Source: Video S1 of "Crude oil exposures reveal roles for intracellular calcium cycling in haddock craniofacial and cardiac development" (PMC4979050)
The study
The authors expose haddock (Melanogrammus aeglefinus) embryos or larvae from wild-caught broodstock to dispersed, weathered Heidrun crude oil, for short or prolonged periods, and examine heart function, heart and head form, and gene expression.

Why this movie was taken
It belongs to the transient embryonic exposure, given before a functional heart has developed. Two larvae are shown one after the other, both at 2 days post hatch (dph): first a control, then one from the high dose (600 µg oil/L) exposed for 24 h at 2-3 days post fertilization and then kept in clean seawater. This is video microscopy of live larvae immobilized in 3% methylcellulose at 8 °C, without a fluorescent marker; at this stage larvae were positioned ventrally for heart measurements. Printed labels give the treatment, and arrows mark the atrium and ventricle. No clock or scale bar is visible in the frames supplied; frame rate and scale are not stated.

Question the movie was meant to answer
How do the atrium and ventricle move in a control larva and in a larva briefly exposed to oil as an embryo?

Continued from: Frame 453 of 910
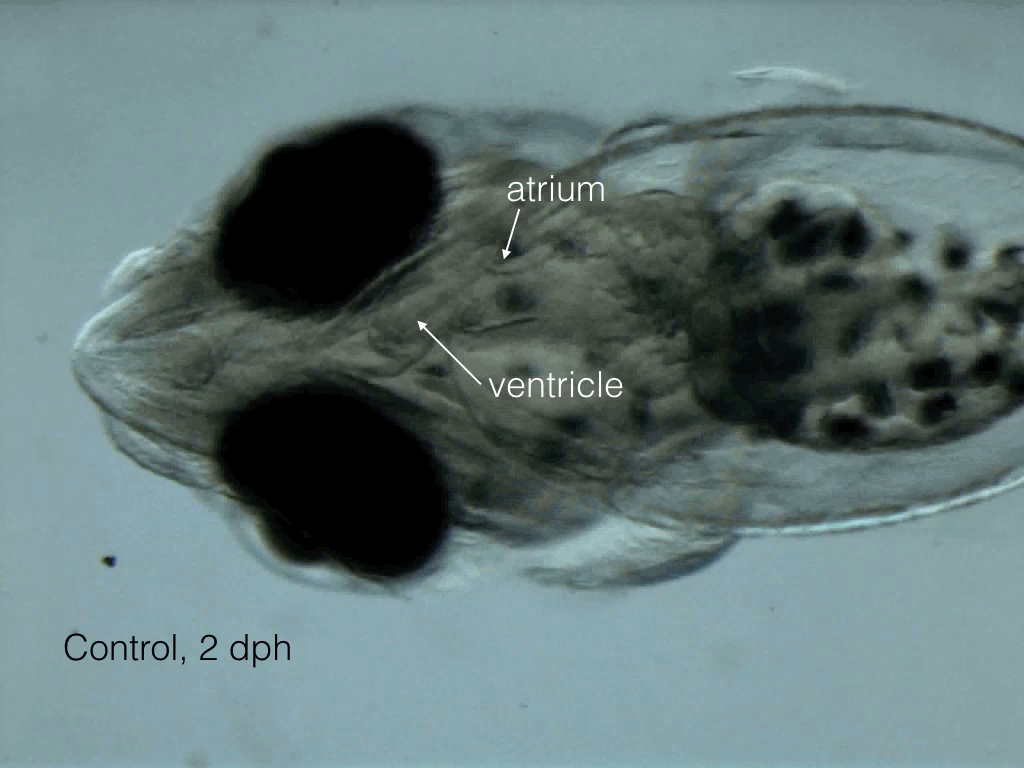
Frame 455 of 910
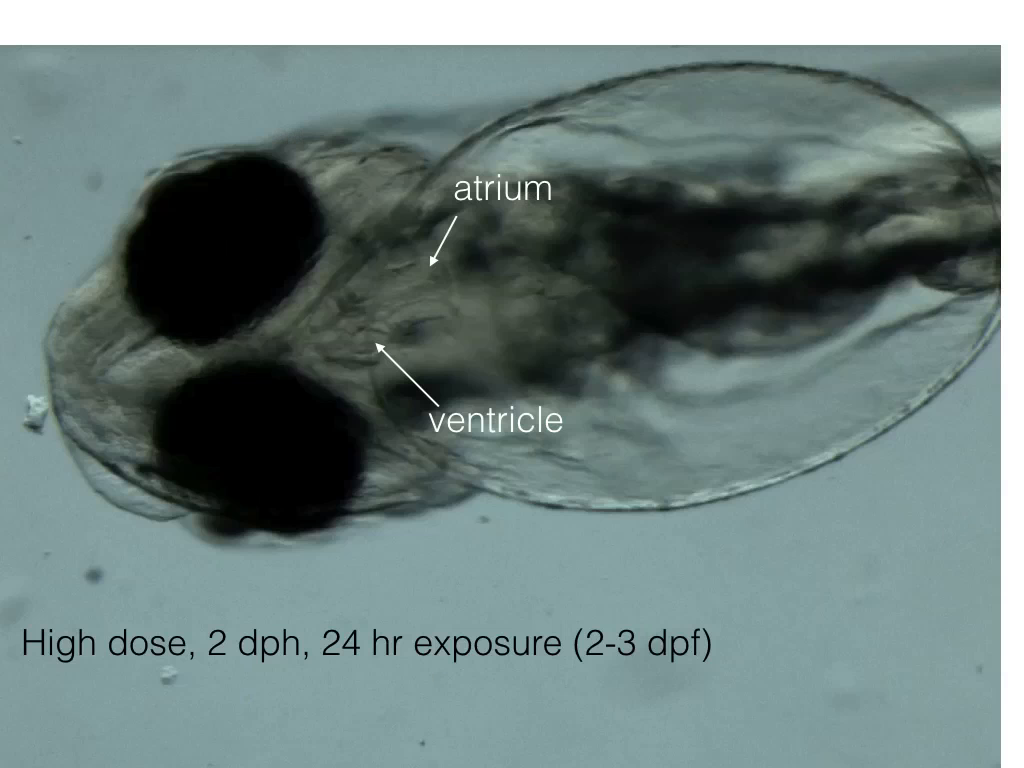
The movie cuts to a second larva, so the differences here are between animals and not changes within one heart. This oil-exposed larva has a blunt, rounded head front where the control tapers to a snout, which suggests its jaw or front skull is underdeveloped. Neural crest cells and early muscle supplying those parts may have been disturbed, although head tilt adds to the effect.

A wide, clear, fluid-filled space surrounds the abdomen. The control has one too, but here it bulges further, consistent with edema from poor circulation or failed salt and water balance.

The ventricle is hard to make out, showing as small, crumpled contours instead of a rounded chamber, and the atrium has only faint, thin edges. Oil given before the heart worked may thus have left a lasting defect in chamber growth or muscle, but one frame could also catch an emptied ventricle. Whether it fills and ejects needs later frames.

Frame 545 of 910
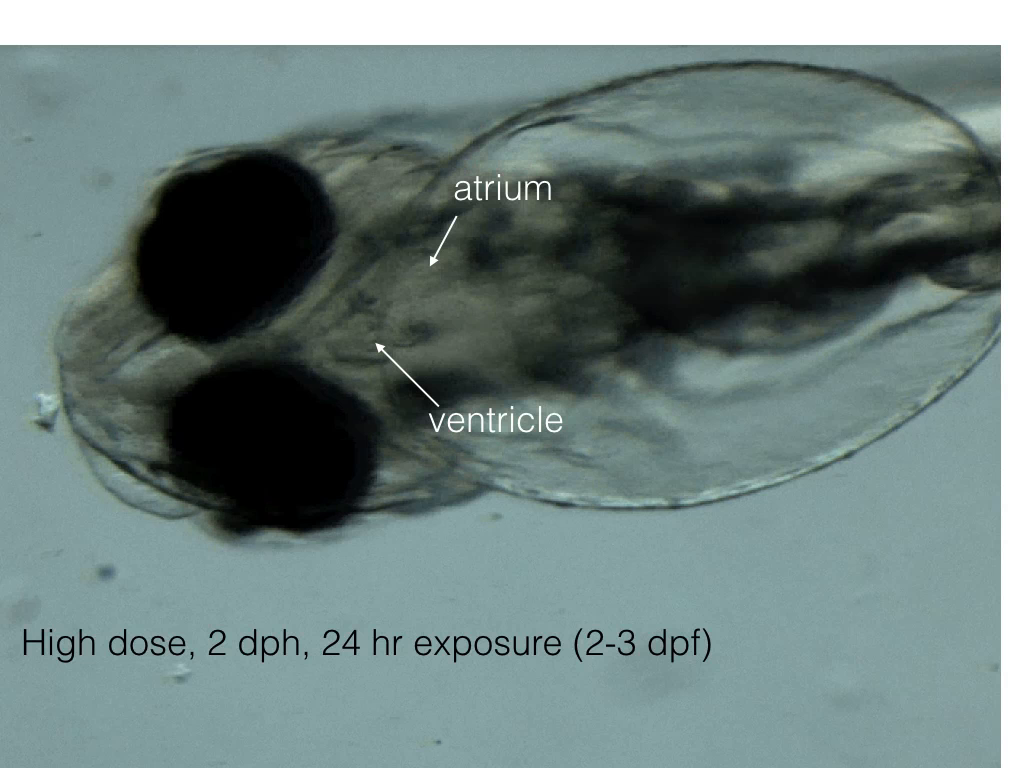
The atrium of the oil-exposed larva beats while its ventricle neither fills nor empties. Three times in this interval a wave of wall movement crosses the atrium: a thin edge at its rear comes into view, then its outer edge sharpens, and about eight frames later a fold arches up at the atrioventricular junction (near frames 467, 499 and 529) before smoothing out. Travel from the venous end toward the ventricle is what a pacemaker-driven atrial contraction should look like. The beats come about every 31 frames, close to the control's 32, so if both clips play at the same speed the pacemaker is not obviously slowed.

The ventricle stays a small, narrow body with crumpled contours between and just behind the eyes, and never widens into the rounded chamber the control reached with every beat. The earlier view therefore did not merely catch an emptied ventricle. Haddock embryos given this oil often hatch with small, silent ventricles (PMC5302885). Here the impulse may fail to cross the junction, or the ventricular muscle may not respond to it or may have formed too poorly to contract. Since the oil was withdrawn days earlier, a lasting developmental defect is probably more likely than continuing block of calcium or potassium currents, although retained oil compounds could contribute. The bulging fluid space around the abdomen does not visibly change.

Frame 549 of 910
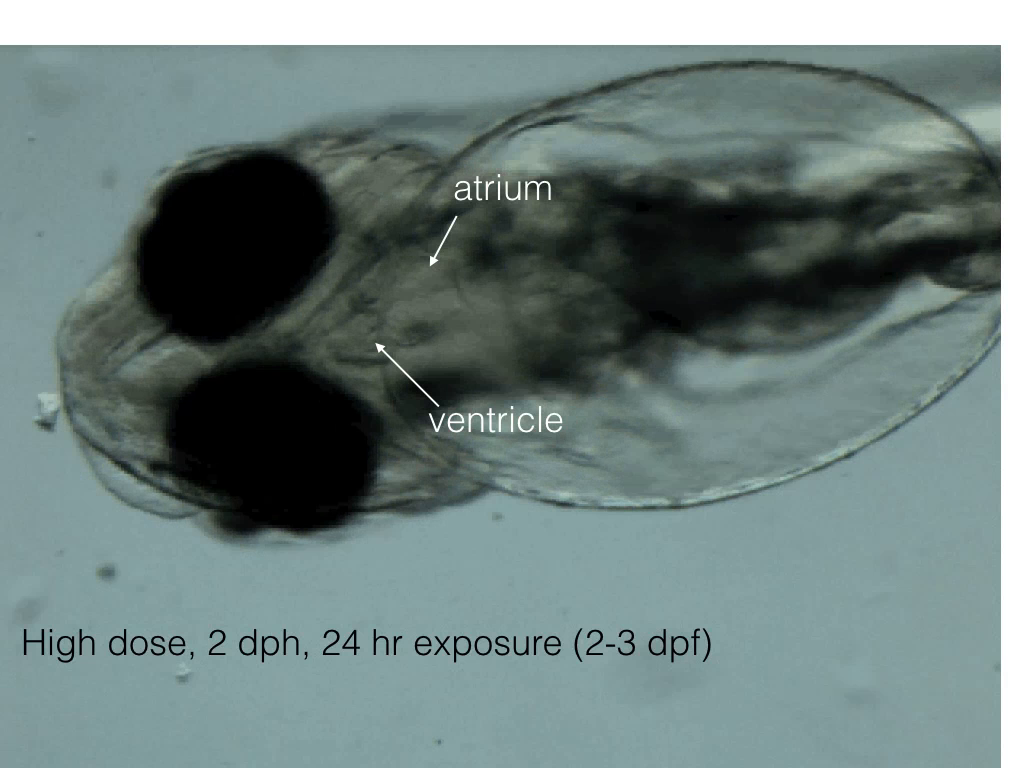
The atrium of the oil-exposed larva is starting another beat while its ventricle stays still. A thin, curved edge comes into view at the rear of the atrium, exactly where one appeared at the start of the earlier beats near frames 489 and 521. The wall there is probably drawing in as its muscle begins to shorten, after the pacemaker at the venous inlet has fired. The tissue sharpens at the same moment, which makes the edge clearer, but its timing, about one cycle after the last, marks it as part of the beat.

The ventricle keeps the same small, crumpled contours in the same place, with no widening or further narrowing. At this early stage of the beat even a healthy ventricle would not yet be ejecting, so this step tests the atrium and not the ventricle.

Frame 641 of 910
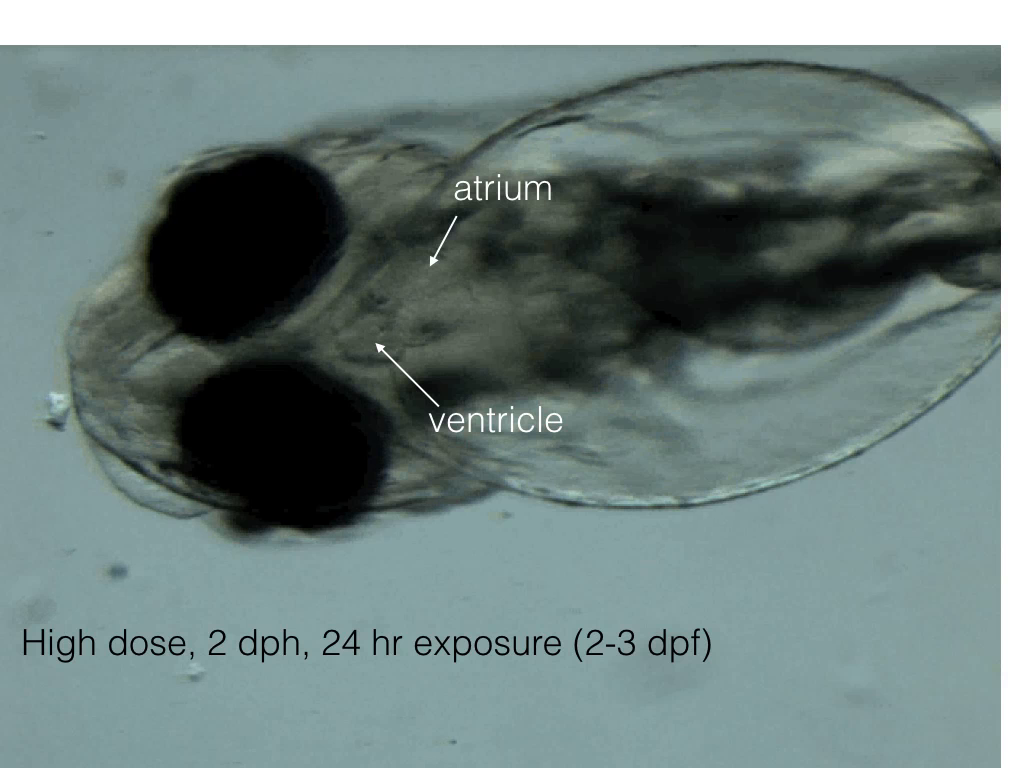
The atrium of the oil-exposed larva beats three more times, and its ventricle still does not pump. In each beat the rear edge of the atrium shows first, its outer edge follows, and the wall at the atrioventricular junction then curls into a dark arch beside the ventricle (near frames 559, 591 and 621). A pale gap opens behind the arch as the fold travels on, and the atrium smooths out again. The interval between beats remains about 31 frames, so atrial pacing is steady.

The ventricle keeps its small, narrow outline between and just behind the eyes. Its lower contour rocks slightly with each beat and the edge of a neighbouring probable melanophore is drawn rearward, but the chamber neither widens nor narrows like the control's. An atrium tugging on a passive ventricle explains such small, beat-locked shifts best, though a very weak ventricular twitch is not excluded. With no visible volume change, the ventricle probably ejects little or no blood. The slow drift of the whole larva is not muscular, and the bulging fluid space remains, consistent with persistent edema.

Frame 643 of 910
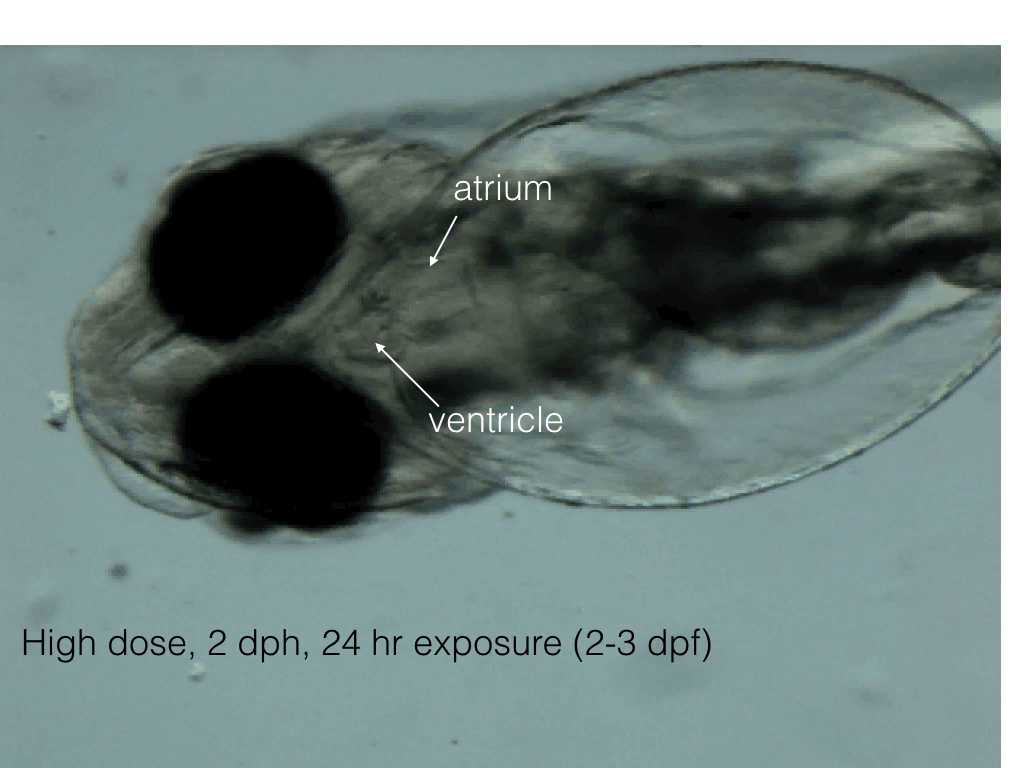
The atrium of the oil-exposed larva is at the onset of its next beat. The thin, curved edge at its rear becomes distinct again, as it did at the start of each earlier beat and about one cycle after the last. It is already faintly present at frame 641, so the simultaneous sharpening of the tissue makes it clearer but does not create it. The rear wall is probably drawing in first, as expected if excitation starts at the venous inlet.

The ventricle's small, crumpled contours stay in place and do not widen. A small, dark, branched spot beside the ventricle also becomes distinct. It is probably a melanophore rather than heart muscle. The step is too brief to test the ventricle, because the wave has not yet reached the atrioventricular junction.

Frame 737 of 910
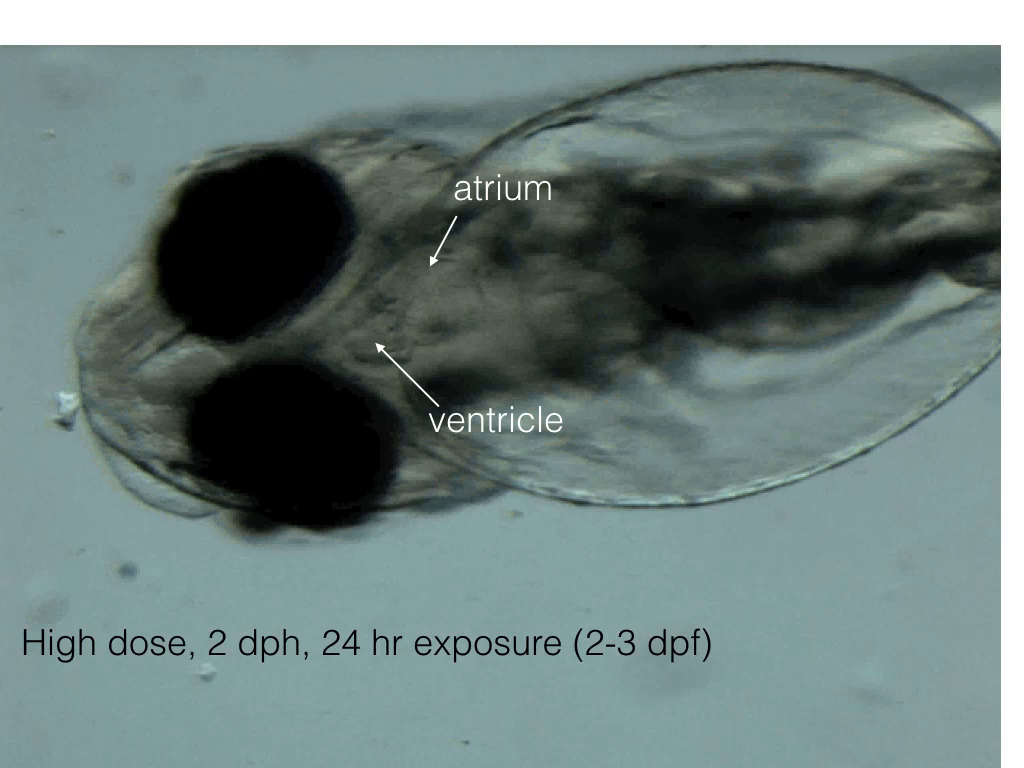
The atrium of the oil-exposed larva beats three more times beside a ventricle that shows no effective pumping. The wave again runs from the rear of the atrium forward, and the wall at the atrioventricular junction arches against the rear end of the ventricle near frames 653, 685 and 715. Each arch closes over that end of the ventricle and makes it look like a small ring. The ring's lower border is still there when the arch has gone, so the ring is the junction moving and not clear evidence of a ventricle filling.

The ventricle itself stays small and narrow between and just behind the eyes, and never takes on the broad form that the control ventricle reached about three times over a similar stretch. Regular atrial beats without matching ventricular volume changes argue against a stopped pacemaker or a non-beating atrium. They leave failed atrioventricular activation, ventricular muscle that cannot respond, or a chamber too poorly formed to fill. The abdominal fluid space stays distended, as expected if the edema is longstanding.

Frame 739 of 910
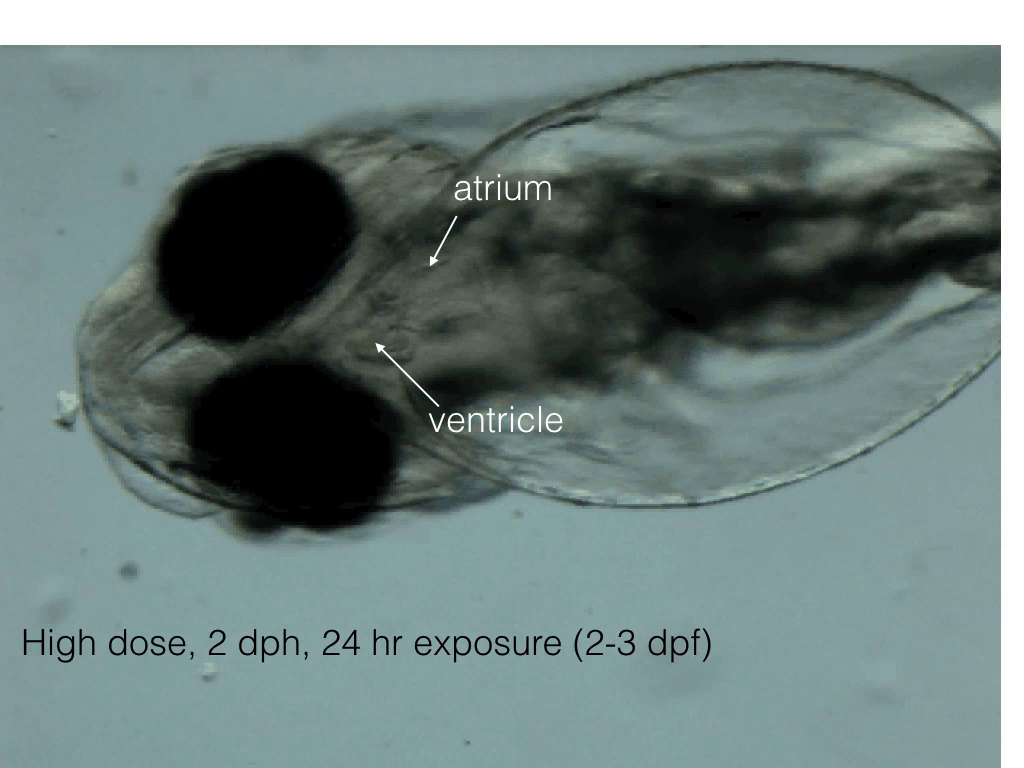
The atrium of the oil-exposed larva is partway through a beat. Its outer edge strengthens, and a thin, dark line appears at the atrioventricular junction beside the ventricle, which is how the junctional arch began in the earlier beats. The contraction has probably passed the rear of the atrium and is reaching the junction. The whole larva sharpens at the same time, but sharpening alone would not supply a new line at the junction in step with the beat.

The ventricle keeps its small, crumpled contours without widening, so the blood that the atrium pushes forward produces no visible filling there. The step is too brief to show how the ventricle responds, and the cause of its failure remains open.

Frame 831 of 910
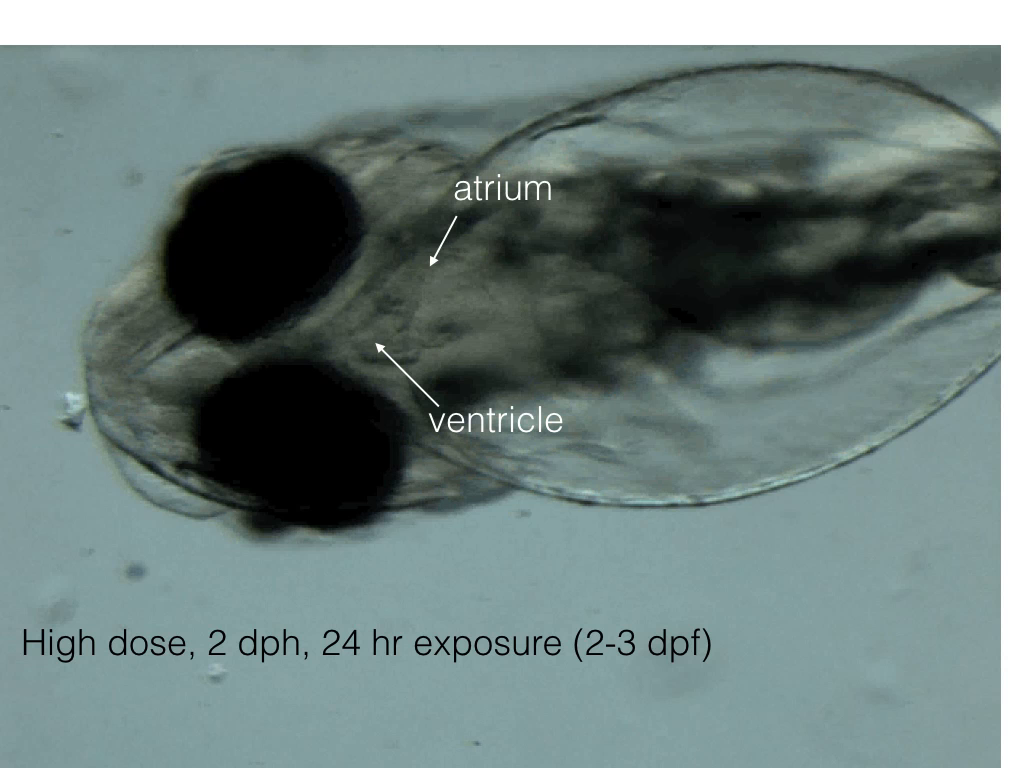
The atrium of the oil-exposed larva completes three more beats, with the junctional wall arching beside the ventricle near frames 747, 777 and 809. Each arch follows the appearance of the rear atrial edge and is followed by a pale gap and a smooth, relaxed wall. Beats about 31 frames apart through so long a stretch show a steady pacemaker and an atrium that contracts and relaxes every time.

The ventricle's small, crumpled contours never widen into a filled chamber. Its outline shifts only slightly with each atrial beat, as a passive chamber pulled at its inlet would, although weak ventricular twitches remain an alternative. The fault therefore probably lies beyond the atrium, in atrioventricular conduction, in blood transfer or in the ventricular muscle. At the end the atrium is relaxed and its edges are faint. The head and nearby particles drift together, so that shift is not muscular, and the abdominal edema is unchanged.

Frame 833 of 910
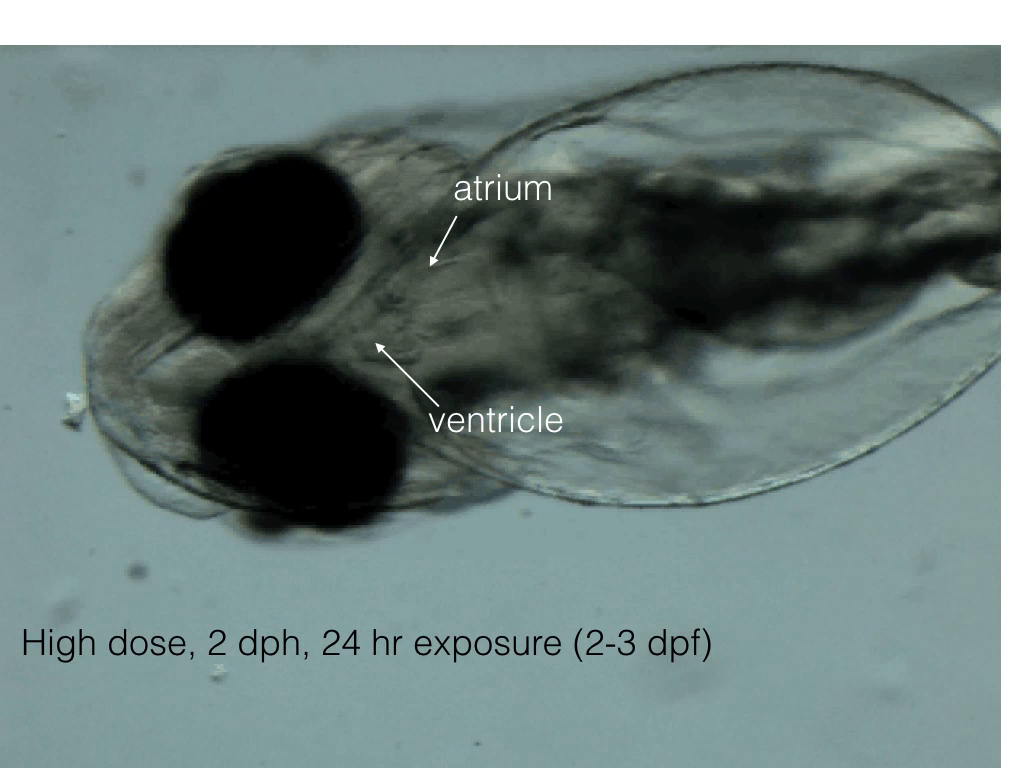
The atrium of the oil-exposed larva begins another beat. A curved edge reappears at its rear and its outer edge strengthens, about one cycle after the same edges marked the start of the previous beat. The eyes' margins, the neighbouring probable melanophore and the abdominal tissue sharpen with them, so their contrast is partly an image effect, but their timing and place fit the opening of an atrial contraction.

The ventricle keeps its small, crumpled contours without widening, so there is still no sign of it taking in a volume of blood that it could eject. Failed activation, poor filling and weak ventricular muscle all remain possible causes of the collapsed ventricle.

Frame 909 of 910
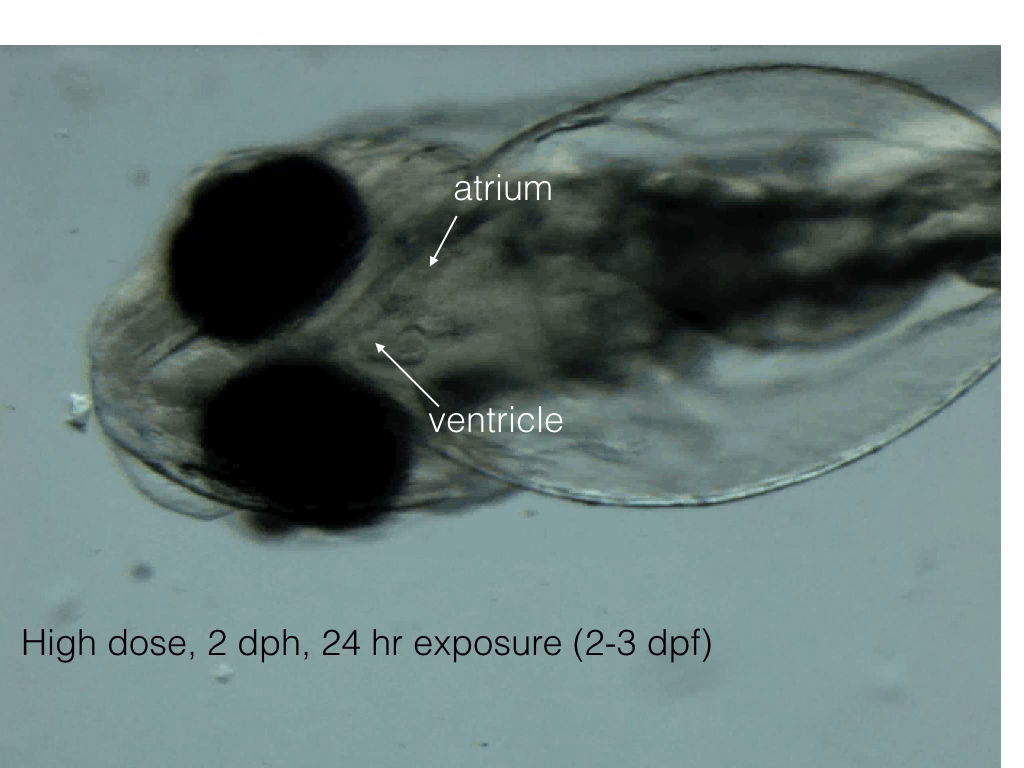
The atrium of the oil-exposed larva keeps beating to the end, while the ventricle stays silent or nearly so. The junctional wall arches beside the ventricle three times (near frames 841, 873 and 905), each time after the rear and outer atrial edges have shown, and the last arch is still present at the final frame. With each arch the rear end of the ventricle looks like a small ring. Between beats the arch dissolves into short creases while the ring's lower border stays where it was, so the rounding and flattening come from the atrioventricular junction rather than from a ventricle filling and ejecting.

About 14 or 15 atrial beats have now passed without one ventricular volume change like the control's. The atrium probably pushes some blood against a ventricle that hardly accepts or ejects it. Small beat-locked shifts of the ventricular outline are probably passive, although a weak twitch cannot be excluded. Lasting damage to atrioventricular conduction, ventricular muscle or chamber growth after the oil was withdrawn would all fit. The abdominal fluid space stays distended, consistent with persistent edema.

